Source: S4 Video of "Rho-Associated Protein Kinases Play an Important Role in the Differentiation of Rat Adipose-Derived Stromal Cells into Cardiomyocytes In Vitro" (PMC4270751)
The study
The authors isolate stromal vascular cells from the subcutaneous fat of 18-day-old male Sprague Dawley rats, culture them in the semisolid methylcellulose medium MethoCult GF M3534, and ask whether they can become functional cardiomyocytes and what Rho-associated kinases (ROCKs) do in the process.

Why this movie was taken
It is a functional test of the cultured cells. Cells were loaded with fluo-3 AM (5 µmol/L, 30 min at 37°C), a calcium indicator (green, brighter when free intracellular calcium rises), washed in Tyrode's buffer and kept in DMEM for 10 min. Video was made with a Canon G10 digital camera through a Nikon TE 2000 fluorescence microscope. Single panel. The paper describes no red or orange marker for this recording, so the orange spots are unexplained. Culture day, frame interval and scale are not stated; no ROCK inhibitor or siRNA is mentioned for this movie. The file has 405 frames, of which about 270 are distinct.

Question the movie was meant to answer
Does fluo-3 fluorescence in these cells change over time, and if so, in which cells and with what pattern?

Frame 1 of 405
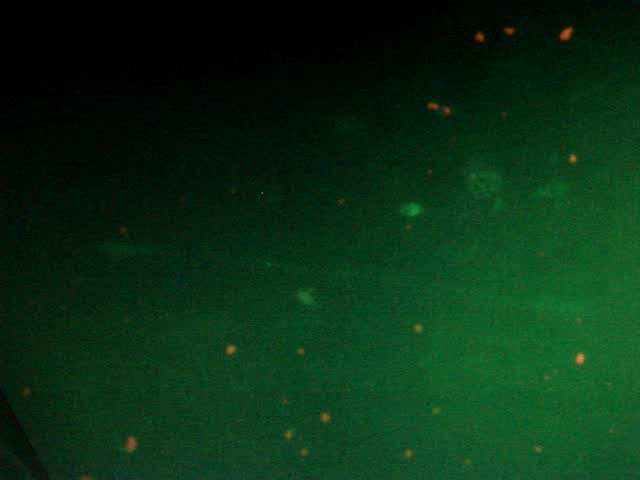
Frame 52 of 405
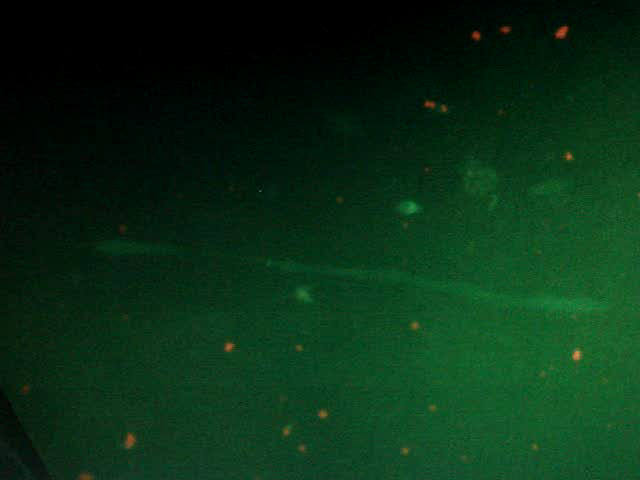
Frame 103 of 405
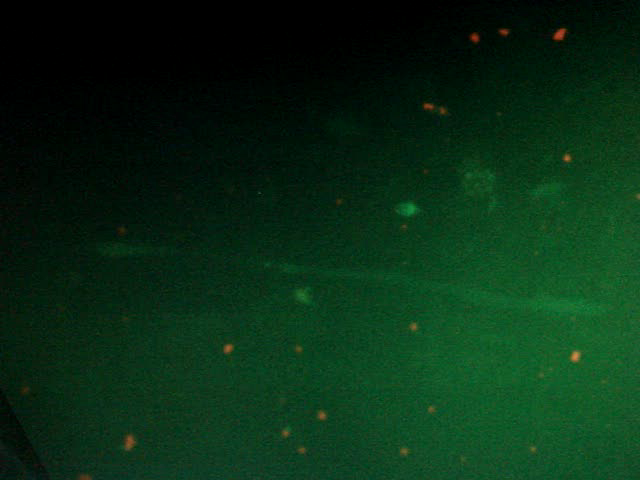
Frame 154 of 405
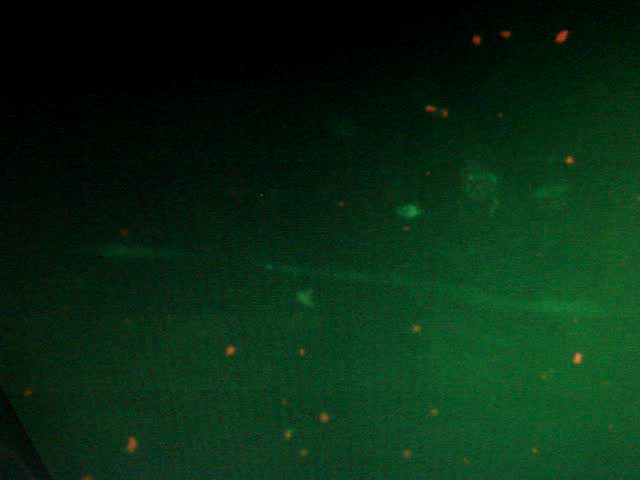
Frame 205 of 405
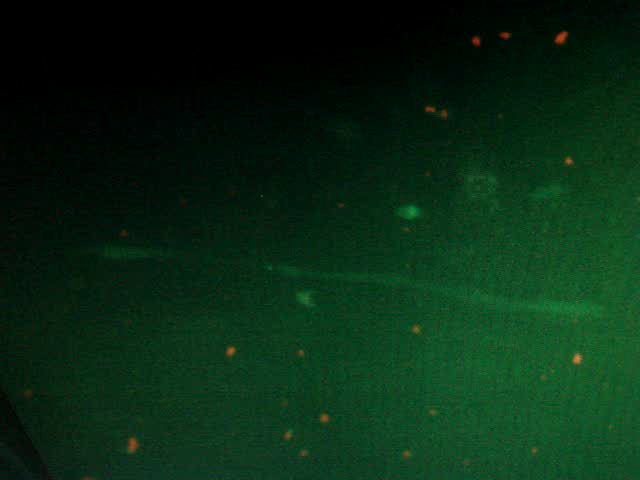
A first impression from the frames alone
A very long structure raises and clears calcium as one unit across a dim bridge. Seen: the strand, bridge and spindle-shaped cell brighten together (frames 12, 52, 93, 139, 185, 231) and fade together (47, 150, 242 onward), with no resolvable lag, while the compact cells stay steady. Known: gap-junction-coupled cells, or one excitable multinucleated cell, can produce near-simultaneous calcium transients, whereas diffusion or a slow IP3 wave would often show a moving front. Inference: this is an electrically continuous structure, either a myotube-like cell or a chain of coupled cells. The roughly eight-frame refresh of faint signals could hide a fast wave, so synchrony does not prove electrical spread.

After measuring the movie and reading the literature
Long muscle-like strand flashes calcium all at once
In one culture of rat fat cells, one long muscle-like strand and the spindle joined to it by a very thin bridge brightened and dimmed together with calcium, too nearly at once for a slow calcium wave; an electrical trigger is likely but was not tested.

No measurement here tests voltage, membrane continuity, nuclei or gap junctions, and the other three movies carry no calcium dye. Everything below concerns one structure in one movie.

The structure is a long strand in a culture of rat fat stromal cells, tapering into a faint bridge that leads to a spindle-shaped body. I followed its fluo-3 signal along the whole path, subtracting flanks and correcting drift. From about frame 8 it brightens and dims repeatedly, falls at frame 233, and then stays quiet.

The observation holds. The thick end makes 19 large steps. The spindle, taper and mid-strand follow in 19 of 19, the bridge in 18 of 19 above noise. Disagreements occur only among small early steps: spindle and bridge at frame 17, bridge at 33. Lines beside the strand and the background do not follow, and four other cells match step direction near chance, 8 to 13 of 22. The bridge is active: 1.60 grey levels against 0.00 +/- 0.18 on displaced lines, a narrow ridge without a gap.

The first reader feared that slow refresh could hide a wave. The refresh is real, about every 8.3 frames. But each refresh shows both ends together, so a lag would make their changes disagree. Spindle and thick end agree at 0.975; a simulated 2-frame lag reaches at most 0.96 and a 4-frame lag at most 0.76. Against perfect synchrony, 0.975 is below the noise ceiling of 0.992, so about one frame of lag remains possible, and the bridge alone is bounded only to under 4 frames.

One correction: an oval cell near (550,190) has its own three slow transients, which also argues against a dish-wide artefact.

An ordinary slow calcium wave is therefore unlikely on any plausible scale, though scale and frame rate are assumed. Electrical activation is the best explanation (about 80%), by inference. One cell with a thin waist or coupled cells cannot be told apart. Slight contraction is also unresolved: one spot on the strand shifts with the signal (r = 0.48), and the right edge differs when quiet.

The paper says only that fluo-3 oscillations occurred; none of its six figures plots calcium. The nearest work reports synchronised calcium in mouse fat-derived beating cells; rat ones show irregular transients that fade under light, and rat myotubes show interconnected bursts. What is left is a lag limit across one bridge: a tidy measurement of expected behaviour.

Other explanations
(a) Flicker, gain or codec refresh as source of synchrony, about 2%: refresh sets when changes show, but control lines, background and four other cells do not follow. (b) Slow calcium or IP3 wave, about 4%: lag of 4 or more frames is rejected in simulations with one assumed kinetic model and a few event spacings; survives only with near-simultaneous starts along the strand. (c) Very fast wave, or transit of about 2 frames or less: not excluded, and could itself be electrical. (d) Motion or defocus, about 4%: width barely changes between high and low (SD 4.4 vs 4.5 and 5.0 vs 5.3 px) while peak rises 34-62%. Against this dismissal: a spot on the strand shifts with signal (r = 0.48, 0.09 px per grey level) while other landmarks do not, and the right edge at half height lies 21 px further in when quiet (583 vs 604). Slight contraction, centroid bias and uneven fading are all possible. (e) Bridge signal is glare, about 5%: narrow ridge argues against it. (f) Two unconnected cells sharing a stimulus, about 5%: none is described; the oval cell does not follow, but a local stimulus cannot be ruled out. (g) Stopping after about frame 233-240: light run-down or natural pause, untested; PMC5290532 reports decay under strong illumination.

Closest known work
Nearest: PMC7810870 (passages opened). Same: beating cells from mouse fat SVF show synchronised calcium transients in five traced cells, with connexin 43 between cells. Different: mouse, cluster of cells, no thin bridge in the passages read. PMC5290532 (passages opened): rat fat SVF with fluo-3, irregular transients that decay under light; it calls the single cells independent and says fused tubes beat concurrently. PMC5095645 (passages opened): rat skeletal myotubes with synchronous electrical bursts, inferred to be interconnected, possibly by unfinished fusion; electrical, true skeletal muscle. PMC4206990 (passages opened): mouse fat multinucleated tubes beat partly in synchrony, arise from fusion. Left as new: only a measured upper limit on lag across one thin bridge in a rat fat culture.

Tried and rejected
Rejected: background flicker (r -0.05); bleaching (background falls smoothly 64 to 51); drift (registered on red channel); bridge glare; lag of 4 or more frames; chance agreement (shuffles, other cells). Inconclusive: contraction of the strand (sub-pixel spot shift, right-edge change); beating synchrony in S3 (shake); beat period in S1-S3 (no clear period). Not done: true firing rate (aliased by refresh); identity of orange spots.

